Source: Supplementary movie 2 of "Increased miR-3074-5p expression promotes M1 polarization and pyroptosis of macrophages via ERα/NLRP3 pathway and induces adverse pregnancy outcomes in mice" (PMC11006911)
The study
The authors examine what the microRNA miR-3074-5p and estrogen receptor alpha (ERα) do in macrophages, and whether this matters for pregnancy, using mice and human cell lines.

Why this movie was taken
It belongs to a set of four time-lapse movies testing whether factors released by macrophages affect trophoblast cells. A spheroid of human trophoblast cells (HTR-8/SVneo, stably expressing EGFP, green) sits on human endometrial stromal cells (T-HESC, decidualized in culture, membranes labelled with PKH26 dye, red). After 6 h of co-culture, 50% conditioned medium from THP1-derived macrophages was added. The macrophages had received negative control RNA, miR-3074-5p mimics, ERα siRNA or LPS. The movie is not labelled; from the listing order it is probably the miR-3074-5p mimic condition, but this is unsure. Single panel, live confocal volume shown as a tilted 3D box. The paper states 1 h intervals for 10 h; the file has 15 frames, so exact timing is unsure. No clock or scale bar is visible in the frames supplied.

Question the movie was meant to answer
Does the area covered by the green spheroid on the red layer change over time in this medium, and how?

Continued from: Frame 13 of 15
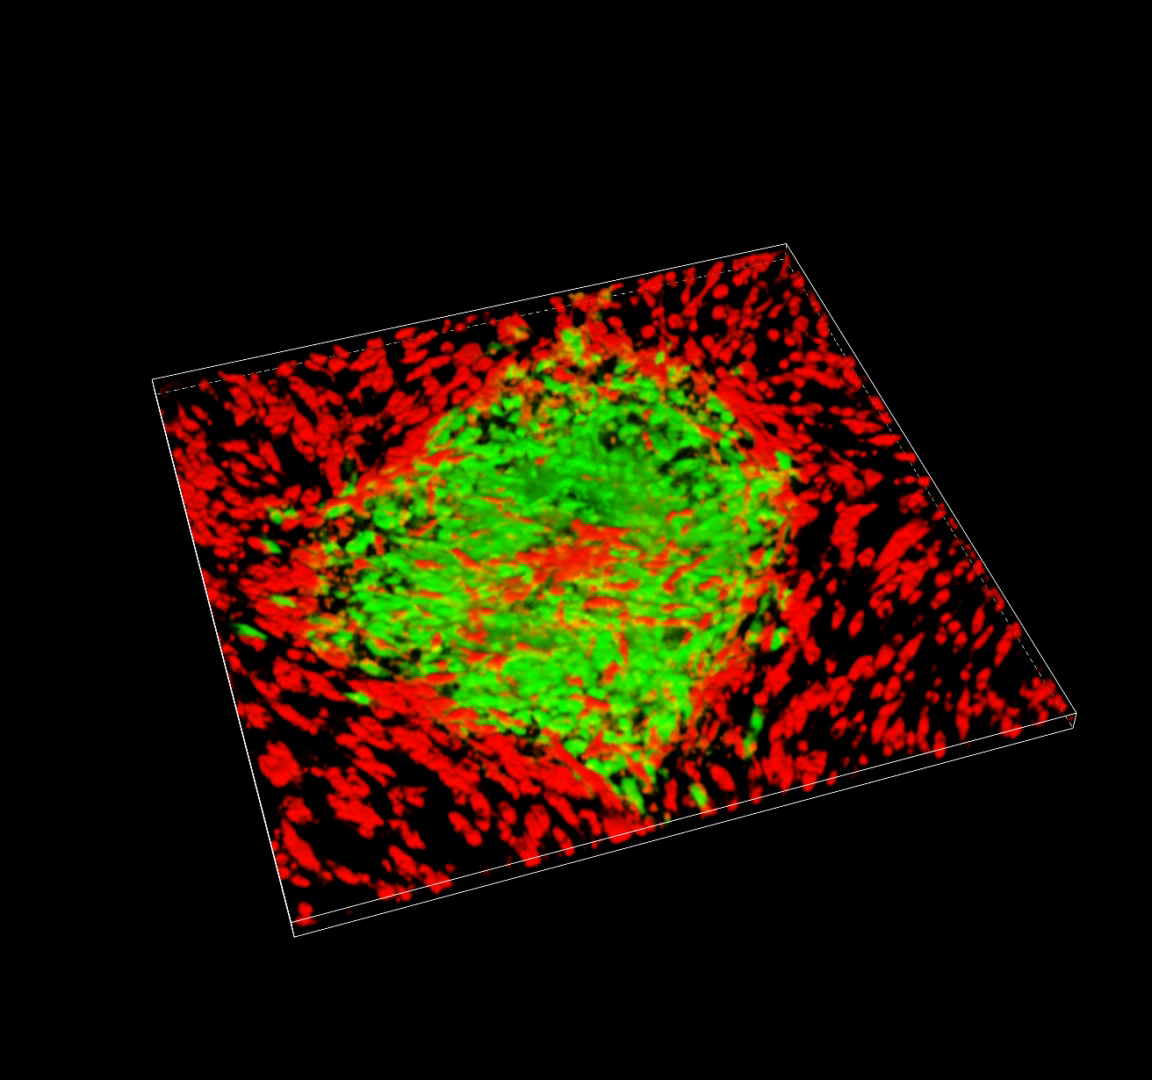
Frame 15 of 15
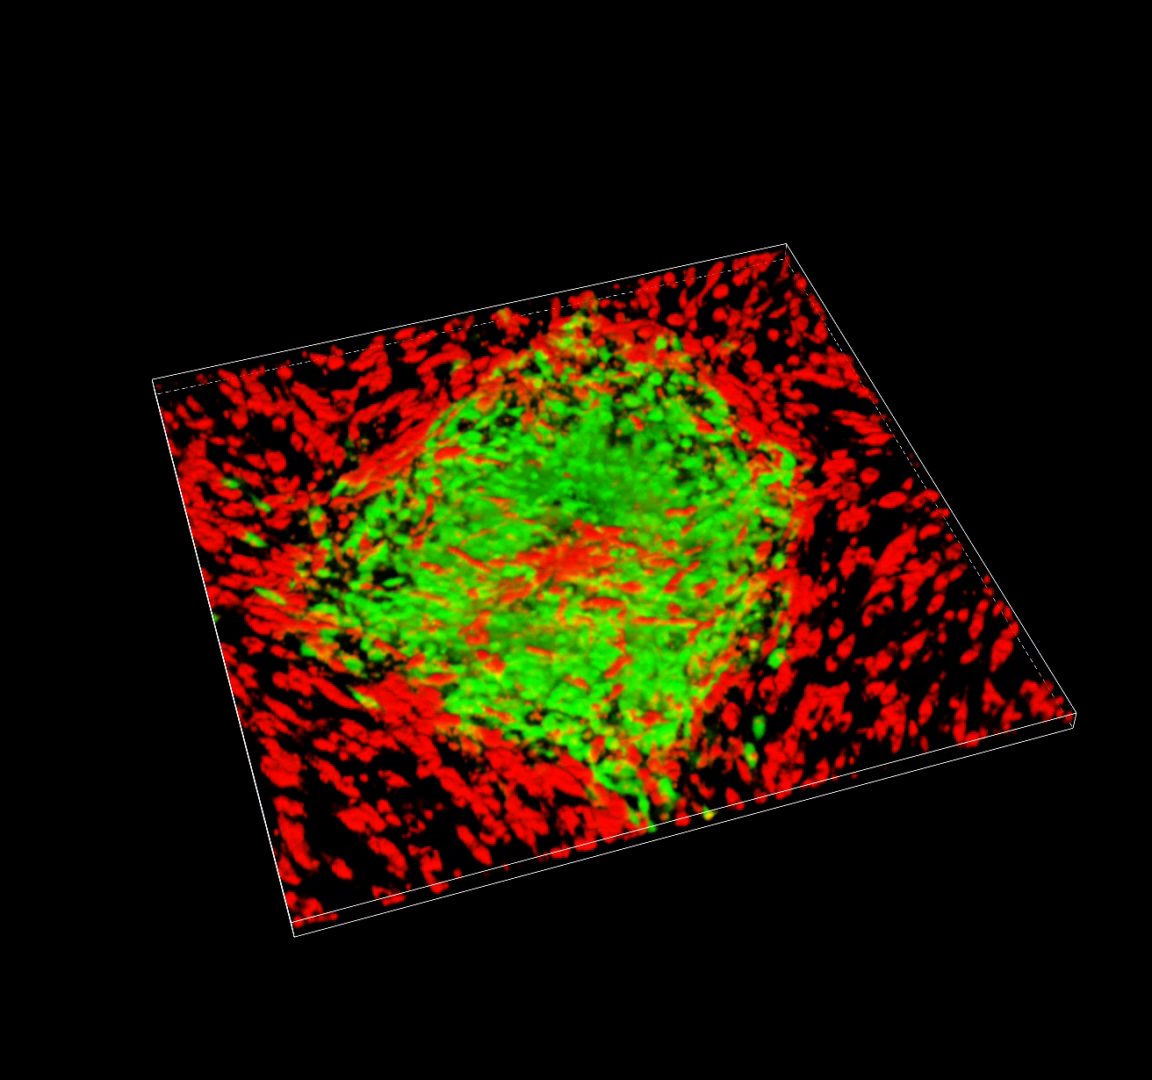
The trophoblasts keep dispersing, and the farthest ones are now reaching the edge of the imaged volume, so later area measurements will miss some of them. On the left, the elongated leader crawls to the boundary until only a trace remains, while the cells above it spread farther outward, still roughly along their stromal neighbours. At the near tip, cells advance about a cell length as a forked front, and the single cell ahead is nearly out of view. The escaped pair separates further with little travel.

Stromal cells between the far and left corners draw into a denser, aligned band, and the patch edge behind it gains almost nothing. Elsewhere, though, trophoblasts advance against crowded stroma too: the far-right front moves a cell width or more into a dense border. Compaction alone therefore does not decide where trophoblasts can go. Small PKH26-positive bodies keep accumulating in the rim gaps, chiefly on the left.

Across the movie the patch roughly doubles its area, by a similar amount in each interval. Scattered cells and rim gaps are added to this advance rather than replacing it: even now bare gaps make up only about 7% of the rim. This shows that trophoblasts stay motile in this medium; whether macrophage factors enhance or slow spreading requires the control.

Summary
Trophoblasts spread from an attached spheroid over decidualized stromal cells, modelling early invasion of the uterine lining. They probably crawl by integrin-based adhesion, with edge cells pulling followers. At frame 1, about 6 h into co-culture, they form a cohesive patch with a ragged rim. By frame 5 the patch has widened on a broad front, with small groups slightly ahead at the left and near tips. By frame 9 single cells and pairs have left the patch, and one escaped cell then rounds up and appears to divide. From frame 11 the rim loosens, with gaps opening between its cells while the interior stays cohesive, and small PKH26-positive bodies gather in these gaps. By frame 15 the near tip is a forked front and some cells reach the edge of the volume. Stromal cells pack into aligned bands beside parts of the border. The few clear escapes run along outward-pointing stroma or into sparse areas. Frames 1 to 15 span about 10 h if the paper's total applies, or 14 h if each frame is 1 h.

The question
Yes, the area increases steadily. Corrected for the tilted view, the patch outline encloses about 1.3 times its starting area at frame 5, 1.5 at frame 9, 1.65 at frame 11 and 1.9 at frame 15. EGFP-positive cover follows it closely; including scattered cells, the outermost territory reaches about 2.4 times its starting extent. The continuous patch advances throughout, and scattering and rim loosening add to it later. Timing in hours remains uncertain.

In the three companion movies, measured the same way, spheroids reach about 2.3 (the first listed, probably the control), 2.2 and 2.1 times their starting area. Fold growth is thus smallest here, which would fit slower spreading in miR-3074-5p mimic medium. But there is one spheroid per movie, conditions are unlabelled and starting sizes differ, and by gain in patch radius, taking the imaged boxes as equal in size, this movie ranks third of four. The comparison suggests a modest difference at most and cannot establish one.

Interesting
1. Stromal cells form dense, aligned bands along the far-left and right borders by frame 15. The bands are clear, but around the rim stromal density does not predict how fast trophoblasts advance, so restraint is unproven. The cells may be compacted by pressure or gather actively: trophoblast secretions attract endometrial stromal cells in other work (PMC3549986). Ablating a band, or inhibiting stromal myosin before co-culture, would test whether trophoblasts then advance faster.

2. Rim trophoblasts separate while interior cells stay together, especially on the left from frame 11, and small PKH26-positive bodies accumulate between them. Rim gaps and such bodies increase in the companion movies too, so they are not peculiar to this medium. The gaps could reflect partial loss of junctions, or stretching of a limited cell number over more surface; the bodies could be stromal fragments or shed membrane. Live cadherin reporters with nuclear tracking, and a live death marker, would separate these.

3. Stromal cells persist as streaks in the patch's centre throughout. They may lie beneath a trophoblast sheet, be incorporated into it, or have passed dye to it. I am sure of the signal, unsure of its source. Optical cross-sections and a non-transferable genetic stromal label would resolve this.

